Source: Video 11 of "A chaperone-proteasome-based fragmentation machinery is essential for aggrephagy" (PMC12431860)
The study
The authors examine how cultured human cells dispose of protein aggregates by selective autophagy, and which chaperones and proteasome subunits take part. They use a chemically induced aggregate, puromycin-induced aggregates and a huntingtin model.

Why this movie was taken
Puromycin produces defective, prematurely ended proteins that collect in aggregates positive for ubiquitin and the autophagy receptor p62. Fixed cells were used to count these before and after drug removal; here a single aggregate is followed live. U2OS cells stably expressing p62 tagged with both mCherry and EGFP were treated with puromycin (5 h in the figure legend, 4 h in a related one) and imaged during washout on an IncuCyte S3 (20x lens). Green is EGFP, red is mCherry, and overlap looks yellow; EGFP is quenched in acidic compartments such as lysosomes, whereas mCherry stays visible. It is a single small crop (23 by 23 pixels, 15 frames). The methods give one image every 30 min for this system, but the interval is not stated for this movie. No clock or scale bar is visible in the frames supplied.

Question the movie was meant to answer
What happens to a p62-positive aggregate over time after puromycin is removed?

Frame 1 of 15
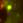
The cell is holding a compact p62 body in its cytoplasm, and at this point most of that p62 is not in an acidic compartment: EGFP is intense in the single punctum and mCherry overlaps it. Puromycin enters growing polypeptides and ends them early, so ribosomes release truncated proteins that misfold and become ubiquitinated. From other work, p62 binds this ubiquitin, self-assembles through its PB1 domain and gathers the cargo into condensates. Its LIR motif then binds LC3-family proteins on a forming autophagosome, which encloses the cargo and fuses with lysosomes.

The tandem tag reports that last step, because lysosomal acid quenches EGFP while mCherry persists. Strong EGFP therefore fits p62 that is free in the cytosol or inside an unfused autophagosome, which the tag cannot tell apart. Nearby, a patch dominated by mCherry probably marks p62 already delivered to lysosomes, so basal flux may be running beside the aggregate. The spot is only a few pixels wide, so its real size and any substructure are unresolved.

With puromycin removed, the supply of defective chains should fall. The test is whether this body loses EGFP before mCherry, as lysosomal delivery predicts, or loses both together, as dissolution or proteasomal clearance might.

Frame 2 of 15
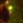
The p62 body persists without clear acidification: it keeps strong EGFP together with mCherry and stays a single compact punctum, so most of its p62 is still outside working lysosomes. Its balance leans very slightly toward mCherry, but one step this small could be noise and shouldn't be read as the start of quenching. Stopping puromycin evidently doesn't make the body fall apart at once, as might be expected if p62 is held by many ubiquitin and PB1 contacts rather than by continued supply of new defective chains.

The body has moved only slightly, which could be cytoplasmic motion or movement of the whole cell. Around it, the weaker patches richer in mCherry have rearranged, with one now beside the body and another a little farther off. These could be mobile lysosomes or autolysosomes carrying older p62, but they can't be followed individually between frames, and proximity alone doesn't show fusion.

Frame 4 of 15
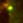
The p62 body is still outside acidic lysosomes: EGFP remains intense with mCherry over the same compact punctum, and the slight lean toward mCherry noted earlier has not continued, so it was not the start of quenching. If images were taken every 30 min, which is not confirmed for this movie, the body has now lasted about 1.5 h. Such persistence is not in itself a sign of a block: after arsenite removal in mouse fibroblasts, p62 bodies shrank gradually and most were gone only by 12 h, and at 3 h many were already wrapped by phagophores or autophagosomes [PMC7782522]. This body could therefore be bare, partly wrapped, enclosed but unfused, or fused and not yet acidic, all of which would keep EGFP.

The mCherry-richer patch beside the body briefly became continuous with it as a short tail, then only a faint patch with both signals remained there. That could be a passing vesicle or a little p62 joining or leaving, but the body kept its EGFP, so this contact did not deliver the bulk of it to a lysosome.

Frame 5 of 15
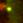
The p62 body is still not acidified: EGFP stays intense over mCherry in one compact punctum, with no loss of either signal. That argues against both lysosomal delivery and dissolution so far, and extends the wait before any acidification. Holding both signals also suggests that any p62 leaving the body is small in amount or balanced by p62 joining it.

The body and the neighbouring mCherry-richer patch have shifted by a similar distance in the same direction, so most of this movement is probably the cell or its cytoplasm drifting (or imperfect image alignment) rather than transport of the aggregate itself. The gap between them is little changed, so the frames give no sign of a lysosome closing in. The mCherry-dominated region beyond that patch looks stronger, which could mean lysosomes holding older p62 are gathering there or have simply drifted into the crop. Either way, its p62 can't be traced to this body, which has lost no visible signal.

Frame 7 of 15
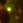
The p62 body still hasn't been acidified: it keeps intense EGFP over mCherry in one compact punctum, and a brief swing toward mCherry reversed by the next image. Lysosomal delivery should remove EGFP and leave mCherry behind, so a swing that recovers is more likely noise or a passing vesicle overlapping the body. At the unconfirmed 30 min interval, the body has now lasted about 3 h, so stopping the supply of truncated chains has not been enough to dissolve it.

The mCherry-rich structures around it turn over much faster. One appeared near the body and was gone an image later, another now lies farther off on the opposite side, and the large region has dimmed, which weakens my earlier suggestion that lysosomes were gathering there. These are probably mobile lysosomes or autolysosomes moving through the crop or focal plane. If so, acidic compartments are within reach, and the delay more likely lies in enclosing the aggregate or in fusion than in a lack of lysosomes nearby.

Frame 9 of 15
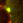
The p62 body is still outside acidic lysosomes: at the unconfirmed 30 min interval it is about 4 h into the movie, and EGFP remains intense with mCherry over it. Neither signal has faded, so the cell has neither delivered the bulk of this p62 to acid nor dissolved it.

The body's outline has become less round, first broadening toward the nearby mCherry-rich region and then appearing slightly elongated along a different axis. A p62 condensate could be deforming, gaining p62 or touching a small neighbour, but with a spot this few pixels across, a change of focus or position could produce the same shapes, so I wouldn't read it as growth or fragmentation.

The mCherry-rich structures keep changing around it. Two lay at a distance in the intervening image, and now one remains bright there with a fainter one nearer the body. That supports mobile, probably lysosomal, compartments passing close by without visibly quenching the body's EGFP, so proximity still hasn't led to detectable delivery.

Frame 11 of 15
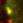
The p62 body is changing shape while still unacidified: over these images it stretches and then resolves into two unequal, connected lobes, both with strong EGFP over mCherry. My earlier caution about its elongation can be relaxed a little, because the change has now persisted and progressed along a similar axis.

The body may be starting to break up, or a second p62 body may have arrived and be touching it. No separate body of comparable brightness is seen approaching, which favours break-up, but the two lobes together carry about a quarter more EGFP than the single body averaged, and a simple split should add none. Extra p62 joining or a change of focus could supply it. In other work, a DNAJB6-HSP70-HSP110 module acting with the proteasome's 19S particle fragments amorphous aggregates, including puromycin-induced ones, before autophagy clears them [PMC13286942]. The lobes haven't separated, though, so this isn't yet fragmentation.

The balance also moves toward mCherry, but an earlier swing of this kind reversed. An mCherry-rich structure, probably lysosomal, has stayed at about the same place over these images, two to three body widths from the larger lobe, so it isn't in contact and there is no sign of delivery.

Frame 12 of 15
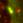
The p62 body keeps its two-lobed form and is still not acidified: both lobes hold strong EGFP, and the lean toward mCherry in the last image has reversed to about the balance the body had before. Quenching would not recover like this, so that lean was not the start of delivery.

The smaller lobe is now closer in brightness to the larger one, and the bridge between them remains bright. Material may be redistributing within one body as it is remodelled, perhaps by disaggregating chaperones, or two touching bodies may be sitting more evenly in focus. The pair still carries more EGFP than the early single body did, by about a fifth, so a simple split still doesn't account for everything. Because the shape has now lasted across images along a similar axis, a chance blur is less likely, but the lobes have not parted, so fragmentation is still unproven.

The mCherry-rich structure that stood off beyond the larger lobe has faded from view, and another now lies to the side, clear of the body. If these are lysosomes, they are still passing without visibly acidifying it, about 5.5 h in at the unconfirmed 30 min interval.

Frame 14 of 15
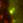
The p62 body is behaving more like two linked pieces than one stretched mass, and neither piece is visibly acidified about 6.5 h in at the unconfirmed 30 min interval. The smaller lobe dimmed in the intervening image, and a dimmer lobe now sits on the other flank of the larger one, at about the same distance, across a weaker bridge. The pair may have pivoted, or the old lobe may have gone and another joined, since one image step can't tell these apart.

The larger lobe stays bright and has rounded up. A thinning link would fit progressive fragmentation, perhaps with disaggregases loosening the aggregate, but two touching bodies could look the same. The evening-out noted earlier hasn't continued, so it is weak evidence for redistribution.

The smaller lobe's dimming doesn't leave an mCherry-rich remnant, so it looks more like p62 loss or a focus change than quenching. A faint body with both signals has also appeared at a distance; its origin is unknown.

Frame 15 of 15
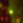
The p62 body ends the movie as a single round punctum that is smaller in signal but not acidified: EGFP is still intense over mCherry after about 7 h at the unconfirmed 30 min interval. The smaller lobe and its bridge are gone, and the two signals have dropped together by roughly a fifth in one step, with their balance unchanged. What remains carries about as much EGFP as the larger lobe alone did before, so the smaller lobe probably did not rejoin it. It may instead have detached and left, dispersed or dropped out of focus.

No mCherry-rich remnant lies where the lobe was, so the tag gives no sign that this p62 was quenched there. In this study's movie of the chemically induced aggregate, a dimmer linked lobe also swings around the main mass, then turns mCherry-dominant and separates within about half an hour, while the main mass keeps EGFP. A similar piece here could have left between two images. Still, no fragment can be traced: a body with both signals, leaning toward mCherry, lies farther off, but a faint one was there before this lobe vanished.

Most of this aggregate thus outlasts the movie, though it ends dimmer in both signals than at any earlier point, which fits losing a piece better than wholesale lysosomal delivery or dissolution.

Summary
Puromycin ends nascent chains early. From other work, the truncated proteins become ubiquitinated and p62 gathers them into bodies that autophagosomes can enclose, whole or in pieces, and deliver to lysosomes. The tandem tag reports arrival there, because acid quenches EGFP while mCherry persists. Here one p62 body keeps intense EGFP over mCherry from frame 1 to frame 15, or about 7 h if images were taken every 30 min (unconfirmed). Most of its p62 therefore stays in the cytosol or in compartments not yet acidic, which the tag cannot separate. The body is compact until about frame 7 (3 h), less round by frames 8-9 (3.5-4 h), and has two connected lobes in frames 11-13 (5-6 h), when the pair carries about a fifth more EGFP than the early body. By frame 14 (6.5 h) a dimmer lobe sits on the other flank across a weaker bridge. At frame 15 one round punctum remains, dimmer in both signals than at any earlier point, by roughly 20-30% against the first ten images. Meanwhile mCherry-rich structures, probably lysosomes or autolysosomes, come and go nearby, one staying in place over several images, without visibly quenching it.

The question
The movie answers this partly. After washout, this p62 body persists, changes shape, becomes two-lobed and then loses the second lobe, with neither wholesale lysosomal delivery nor complete dissolution. The final punctum carries about as much EGFP as the larger lobe alone did, so rejoining is unlikely, and a piece breaking away fits best. That would match other work in which a DNAJB6-HSP70-HSP110 module and the proteasome's 19S particle fragment amorphous aggregates, including puromycin-induced ones, before autophagy [PMC13286942]. Two bodies touching and parting, or a focus change, remain possible, and the extra signal while two-lobed is not explained by a simple split. The single lobe rests on one final image, no detached piece can be followed, and no body is seen turning from both signals to mCherry alone. One aggregate a few pixels wide, with colour detail coarser than its lobes and no untreated or inhibitor control, cannot establish the usual fate or mechanism.

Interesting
First, the body becomes lobed only after hours of apparent stability. Remodelling may need slow recruitment of chaperones or proteasomes, or a loosening of p62 contacts. My confidence is low to moderate; faster, high-resolution z-stacks with HSP70, HSP110 or proteasome-subunit depletion would test whether the lobes are fragments and what makes them.

Second, mCherry-rich structures repeatedly lie near the body while it keeps EGFP. If they are lysosomes, fragmentation, enclosure or fusion, rather than lysosome supply, may limit clearance. Hours of persistence are not unusual: after arsenite removal, most p62 bodies disappeared only by 12 h, and many were wrapped by membranes at 3 h [PMC7782522]. I am moderately sure of the proximity but not of their identity; LysoTracker or LAMP1 with LC3, and correlative electron microscopy, would show whether the body is bare or enclosed.

Third, the second lobe disappears without an mCherry-rich remnant, and the two signals fall together. In this study's movie of the chemically induced aggregate, a lobe turns mCherry-dominant and separates within about half an hour, so here a piece may have left between images; dispersal, proteasomal turnover or loss of focus are alternatives. My confidence is low; photoconvertible p62 imaged every few minutes, with bafilomycin or proteasome inhibition, could trace it.

